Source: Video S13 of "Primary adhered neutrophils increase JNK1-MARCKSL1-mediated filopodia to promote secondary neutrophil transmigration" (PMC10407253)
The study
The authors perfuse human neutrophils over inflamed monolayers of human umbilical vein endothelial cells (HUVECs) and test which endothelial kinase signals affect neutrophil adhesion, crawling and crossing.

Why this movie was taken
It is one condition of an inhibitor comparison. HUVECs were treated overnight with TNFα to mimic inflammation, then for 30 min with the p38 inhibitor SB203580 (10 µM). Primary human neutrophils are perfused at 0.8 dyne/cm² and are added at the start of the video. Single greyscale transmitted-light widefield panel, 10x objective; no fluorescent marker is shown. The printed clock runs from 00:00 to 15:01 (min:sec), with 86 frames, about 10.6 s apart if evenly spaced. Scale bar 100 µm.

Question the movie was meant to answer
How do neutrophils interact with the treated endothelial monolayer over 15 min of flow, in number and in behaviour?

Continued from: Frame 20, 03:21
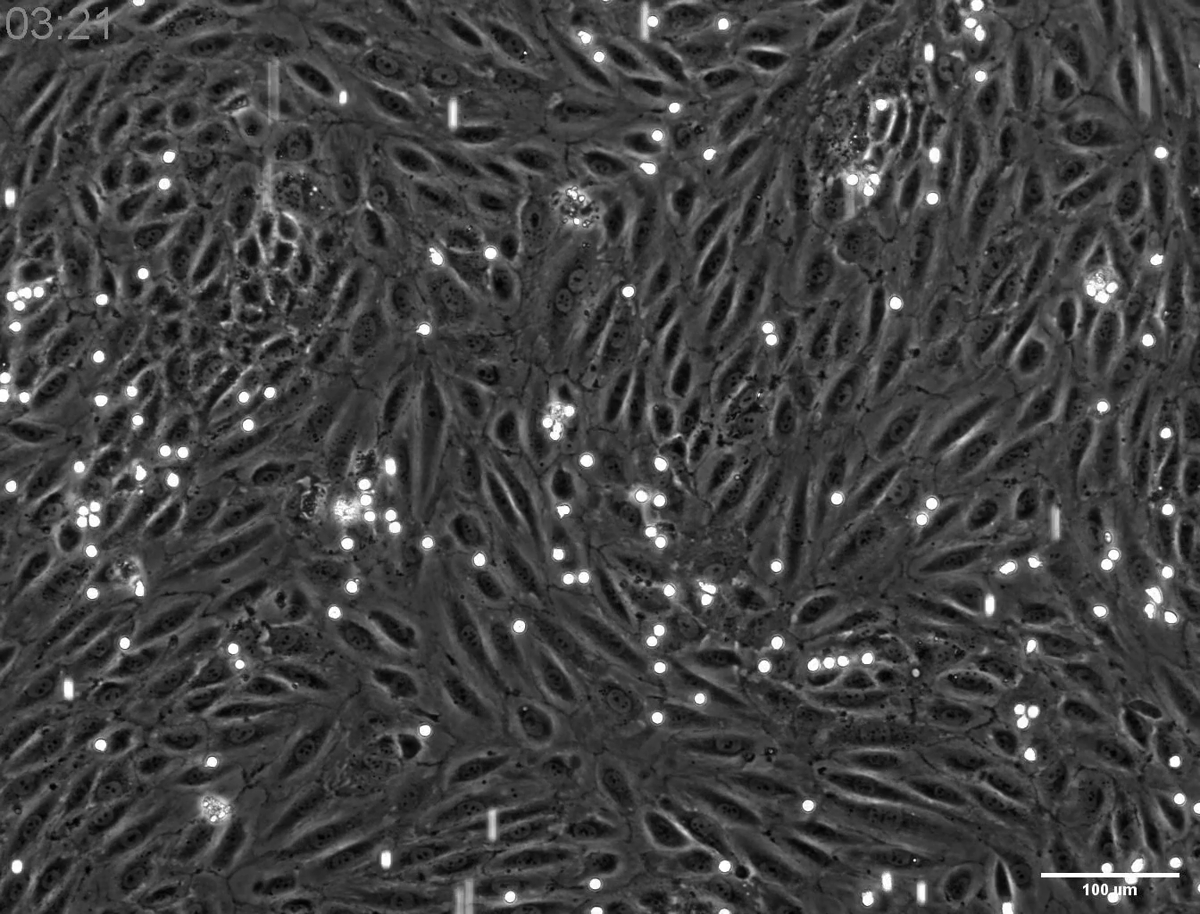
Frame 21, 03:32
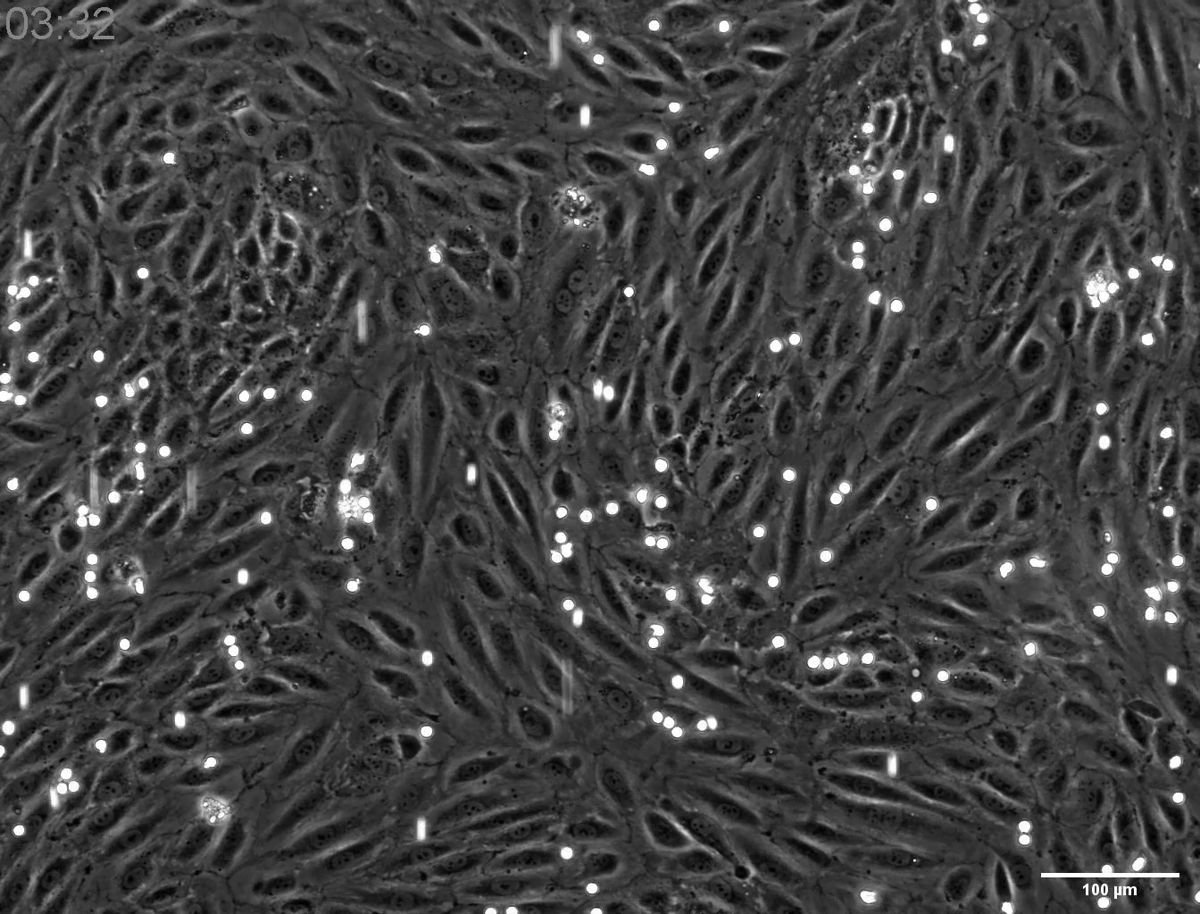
Capture still exceeds release, while firmly held neutrophils are starting to polarise. Sharp cells rise to roughly 150, and about 85, more than half, keep their places. Near the centre, several isolated cells and a pair of cells have detached, while others settle beside cells already held there. The lower-right cluster has gone, but the row of four on the HUVECs nearby is intact. Whether a neutrophil stays therefore probably depends on its own β2-integrin activation and the local endothelial surface, not on group membership alone.

The polarisation evidence is better than before. In the centre, one neutrophil stays put beside its neighbour while going from round to curved, and another below the left debris-like clump gains a small bud. A third, higher up, keeps its pointed projection. These fit actin-driven protrusion after arrest, but displacement is too small to call crawling.

The first hint of crossing also appears. In the upper centre, a round neutrophil held in one place since about 02:49 shrinks slightly as a small dark lobe emerges at its side, as if part of it were being pushed beneath the HUVECs; one frame cannot establish this.

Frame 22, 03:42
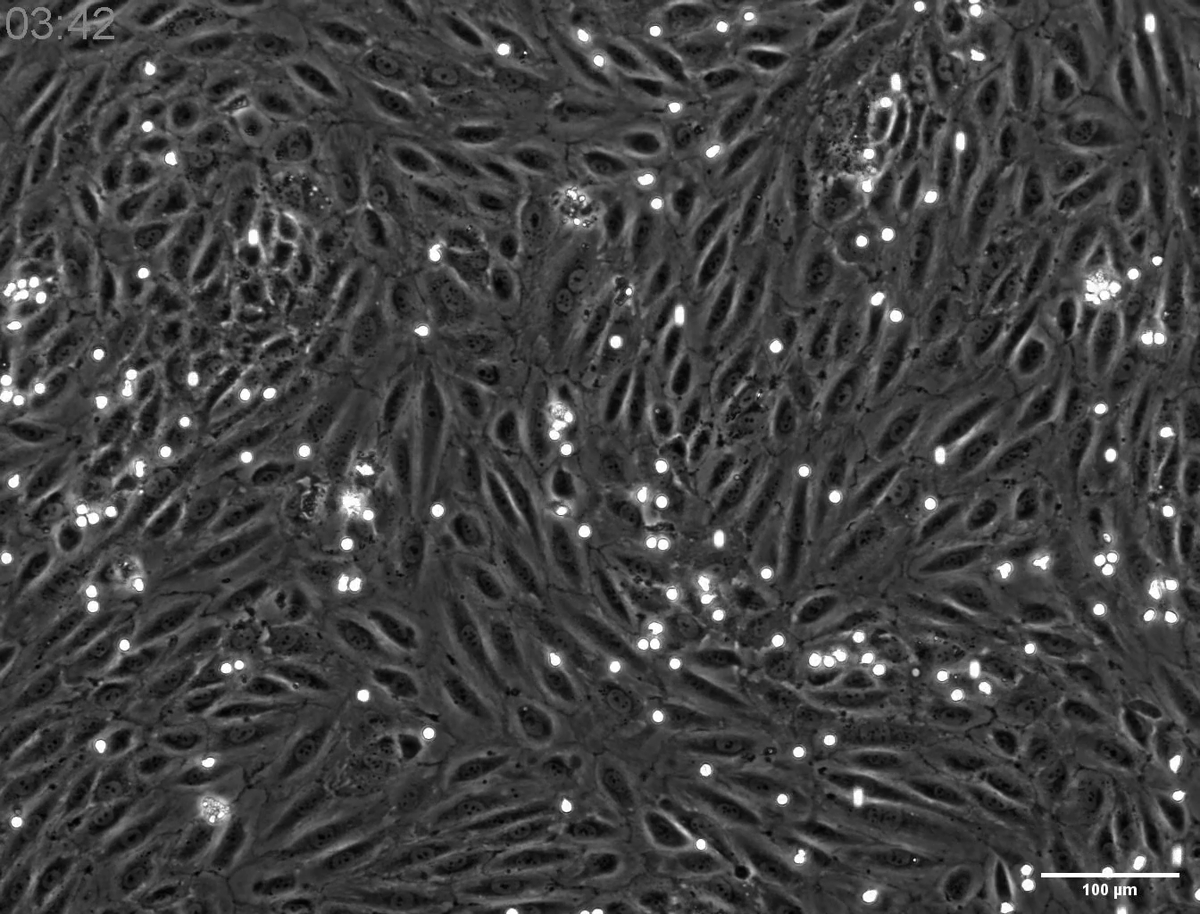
The first probable crossing is under way, about a minute after firm arrest began. In the upper centre, the neutrophil that had just gained a dark lobe shrinks in 10 s to a small bright dot beside a dark, lobed, bright-rimmed body on the same HUVEC. This fits actin-driven squeezing of the cell from above the monolayer to below it; spreading flat on top is less likely for so dark and lobed a body.

Elsewhere, groups are parting into firmly held and weakly bound cells. Sharp cells stay at roughly 150, with about 90 keeping their places, so release now offsets capture. A group of five on the HUVECs below centre drops to one, and the compact trio left of centre and a small cluster at lower left disappear. The nearby row of four persists and gains two neighbours, and the upper left-edge group grows to about six. Proximity seems to aid capture, while holding depends on each cell's integrin state or local endothelial ligand.

Polarisation continues in some held cells: the curved central neutrophil keeps its shape, the row's third cell becomes lobed, and a round cell left of centre flattens almost in place. Some newcomers are already pointed, so shape alone does not prove activation after arrest here. No clear crawling is visible.

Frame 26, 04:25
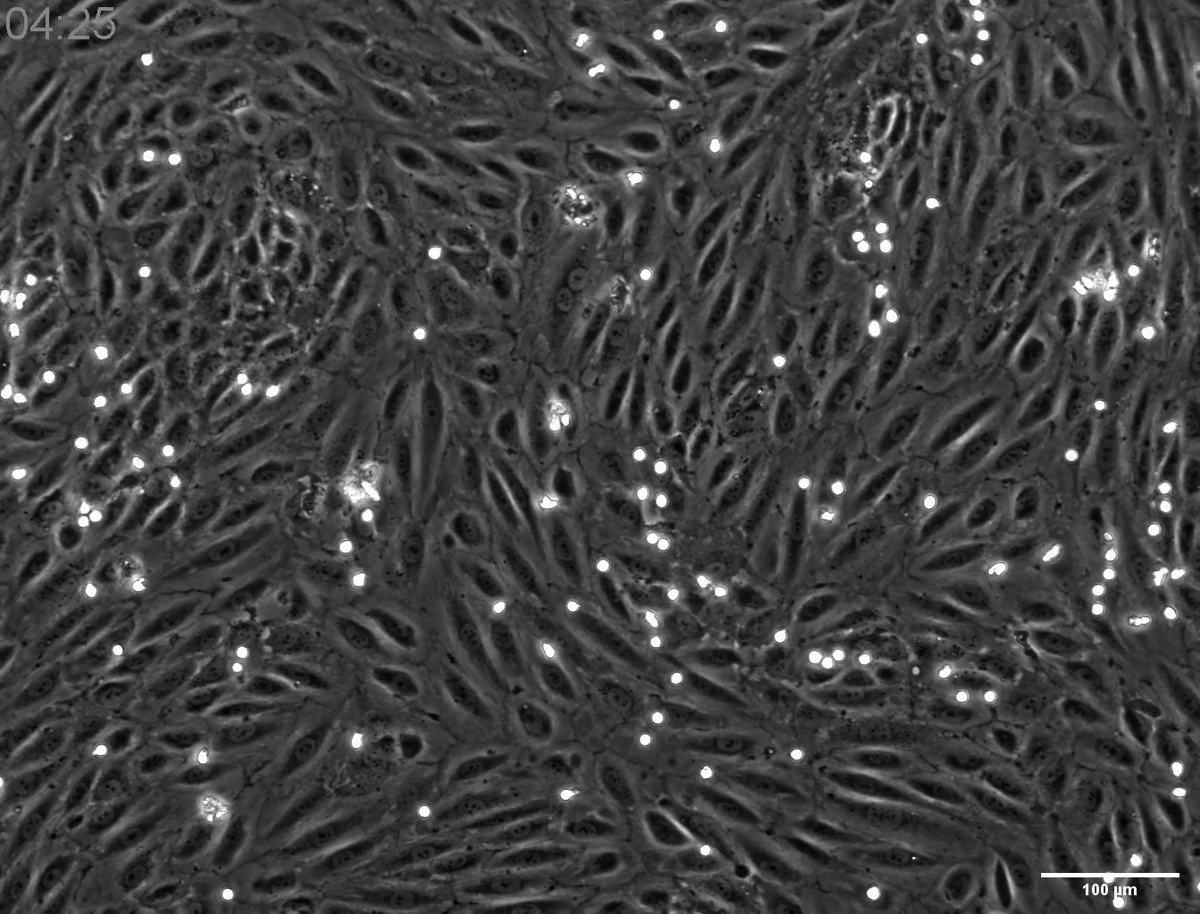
Probable crossing and convincing crawling now appear together, as the adherent population passes its peak. The neutrophil in the upper centre loses its last brightness by 03:53 and remains as a dark, granular body, so its conversion took about 20-30 s. A second, held near the lower right since about 03:10, gains a dark lobe at 03:53, shrinks to a dot by 04:14 and is a dark, drawn-out body at 04:25. Both sequences fit actin-driven passage beneath the HUVECs.

To the right of the row of four, two irregular neutrophils move steadily apart, mainly across the flow: one by about 9 µm in 43 s, the other by about 4 µm, or roughly 13 and 6 µm/min. Opposite directions rule out field drift or passive dragging as a shared cause, so β2-integrin-supported, actin-driven migration is likely.

Sharp cells peak at roughly 150 around 03:53, then fall to about 125. New arrivals drop from about 60 to 20 per 10 s and short streaks dwindle, so the bolus is passing. About 110 cells, including the row of four, keep their places; firm arrest is outlasting delivery.

Above and left of the crawlers, an irregular neutrophil caught around 04:04 stays nearly put, then dims and flattens at its margin, probably as it spreads.

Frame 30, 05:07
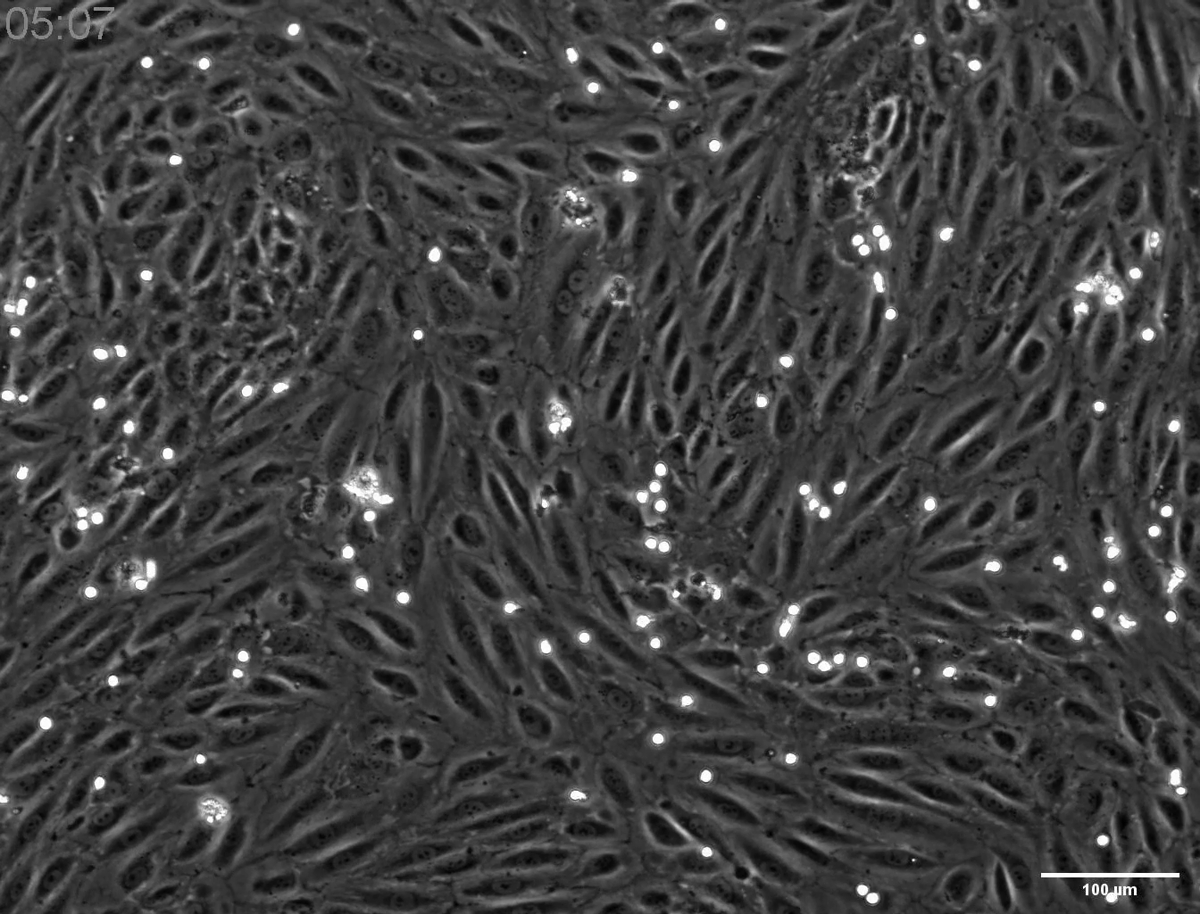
Crossing continues one cell at a time while other held neutrophils crawl. In the upper-right group, a round neutrophil shrinks over a dark, granular body and is replaced by it by 04:46; one on the left side converts similarly by about 05:07, and on the granular HUVECs right of the central column bright cells give way to two dark, lobed bodies. The dark body formed near the lower right by 04:25 also reshapes from a thin streak to a broad, lobed patch, as a neutrophil moving beneath the HUVECs might.

The neutrophil that flattened by 04:25 regains its brightness as it moves about 14 µm in 42 s, partly against the flow, so its dimming was reversible spreading, not crossing. Shear cannot push a cell upstream, so this is active crawling; about half of strongly crawling neutrophils go upstream on other inflamed endothelium (PMC10503216). A neutrophil beneath the upper-right group also elongates and advances along the flow axis. The diverging pair slows.

Rolling is directly visible too: near the right edge a round newcomer advances about 25 µm per 10 s down the flow from 04:36, roughly 2 µm/s, and brakes by 05:07. Arrivals, about 20-25 per 10 s, nearly match losses, so sharp cells stay near 120.

Just left of the central cluster, a flattened neutrophil beside a HUVEC nucleus is also losing its brightness.

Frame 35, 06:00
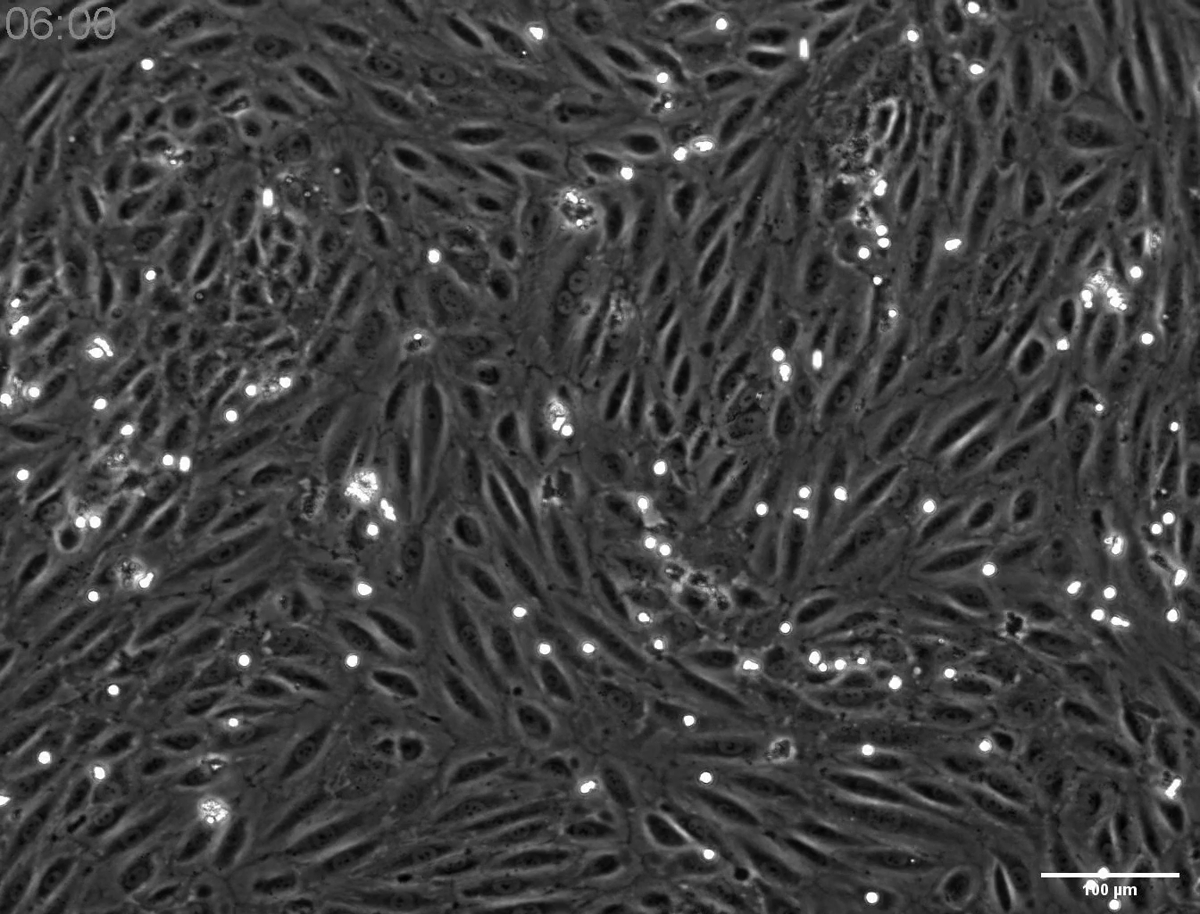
Probable crossing is becoming common in the arrested population. A neutrophil left of centre shrinks and dims between 05:18 and 05:39, then stays as a flat, dark-lobed body with a small bright centre. Another, below the row of four, flattens by 05:28 and remains a dull, granular patch. Near the right edge a bright cell dwindles while a dark, lobed body appears beside it, as if part of the cell were still above the HUVECs. Two neutrophils beneath the upper-right group also shrink in place, each with dark material beside the remaining bright part. The actin-driven squeezing, perhaps through junctions, is inferred; extreme spreading remains possible for the flat, dull bodies.

The candidate left of the central cluster is now dark, which strengthens the crossing reading.

Bright cells fall to roughly 100. Crossing is not the only cause: a similar number of held cells slide away or vanish within 10 s and leave clean endothelium, as expected when bonds fail. One of the crawling pair, for example, jumps about 16 µm down the flow between 05:18 and 05:28, too fast for crawling. A few short streaks show continuing delivery.

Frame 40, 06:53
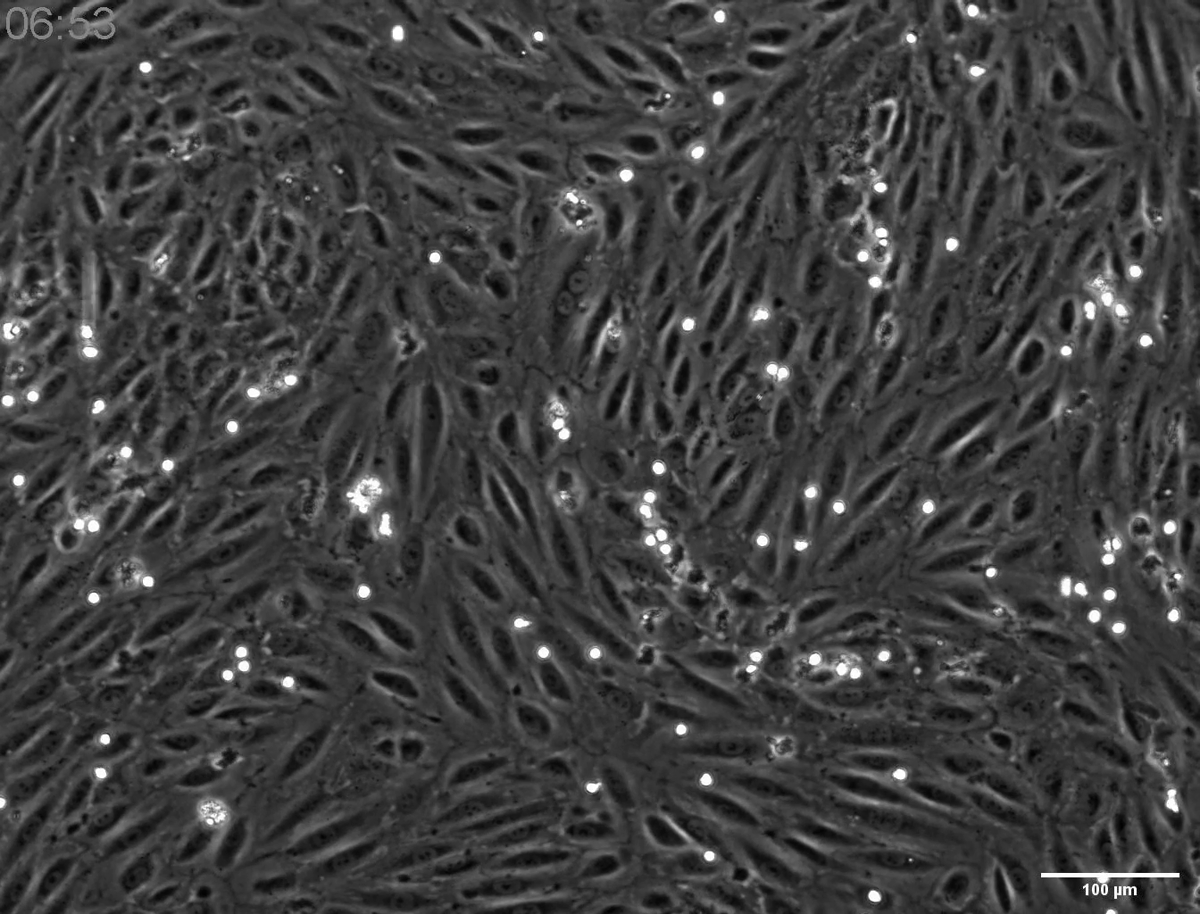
Probable crossing is now spreading through the adherent neutrophil population and, with detachment, draws on it faster than capture replaces it: sharp bright cells fall to about 90. Near the right edge, the half-bright neutrophil loses its last bright part by 06:11, leaving a lobed, granular body. The two beneath the upper-right group become a flat granular body and a dark lobed one by about 06:32. Others, including cells near and just right of the former row of four, shrink in place over tens of seconds, as expected if actin-driven squeezing carries them below the HUVECs.

Darkness is not fixed afterwards: the candidate left of the central cluster and the dark body near the lower right that formed by 04:25 become lighter and granular, perhaps as the cells spread thinner or change depth; partial re-emergence cannot be excluded.

Arrest also remains adjustable. Right of centre, two round neutrophils slide about 15 µm along the flow axis by 06:21, then nearly stop, while a neighbour stays put; this favours slow rolling or slipping over crawling.

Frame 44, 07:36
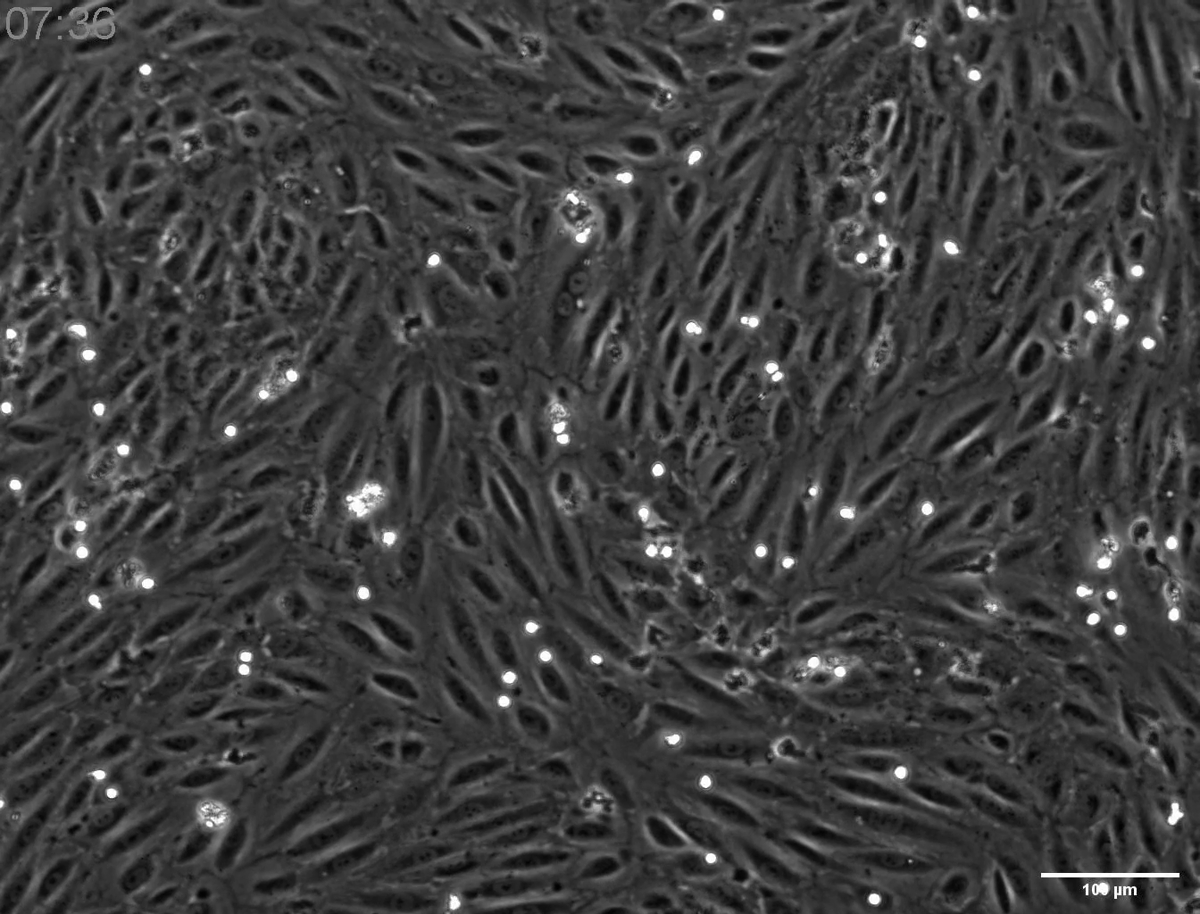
Probable crossing is now draining the bright neutrophil population faster than capture refills it, leaving about 75-80. It clusters where earlier cells were held. In the column below the centre, two or three bright cells disappear while dark, lobed bodies persist beside them. To its lower right, a bright pair turns into a dull granular body by 07:15 and stays so. Isolated cells convert too: one near the lower centre shrinks by 07:15, then spreads as a flat granular body. Seeing these bright-to-dark sequences weakens endothelial damage as the explanation at these sites. Clustering could mean locally permissive junctions, known as hotspots in other work, or simply more cells there.

Other neutrophils still search. Right of the column, an irregular cell crawls roughly 10-15 µm diagonally in 43 s, and two higher up become bilobed, consistent with actin-driven polarisation. Detachment also removes cells, while a few arrivals, including a pair at lower left of the column, show that capture persists.

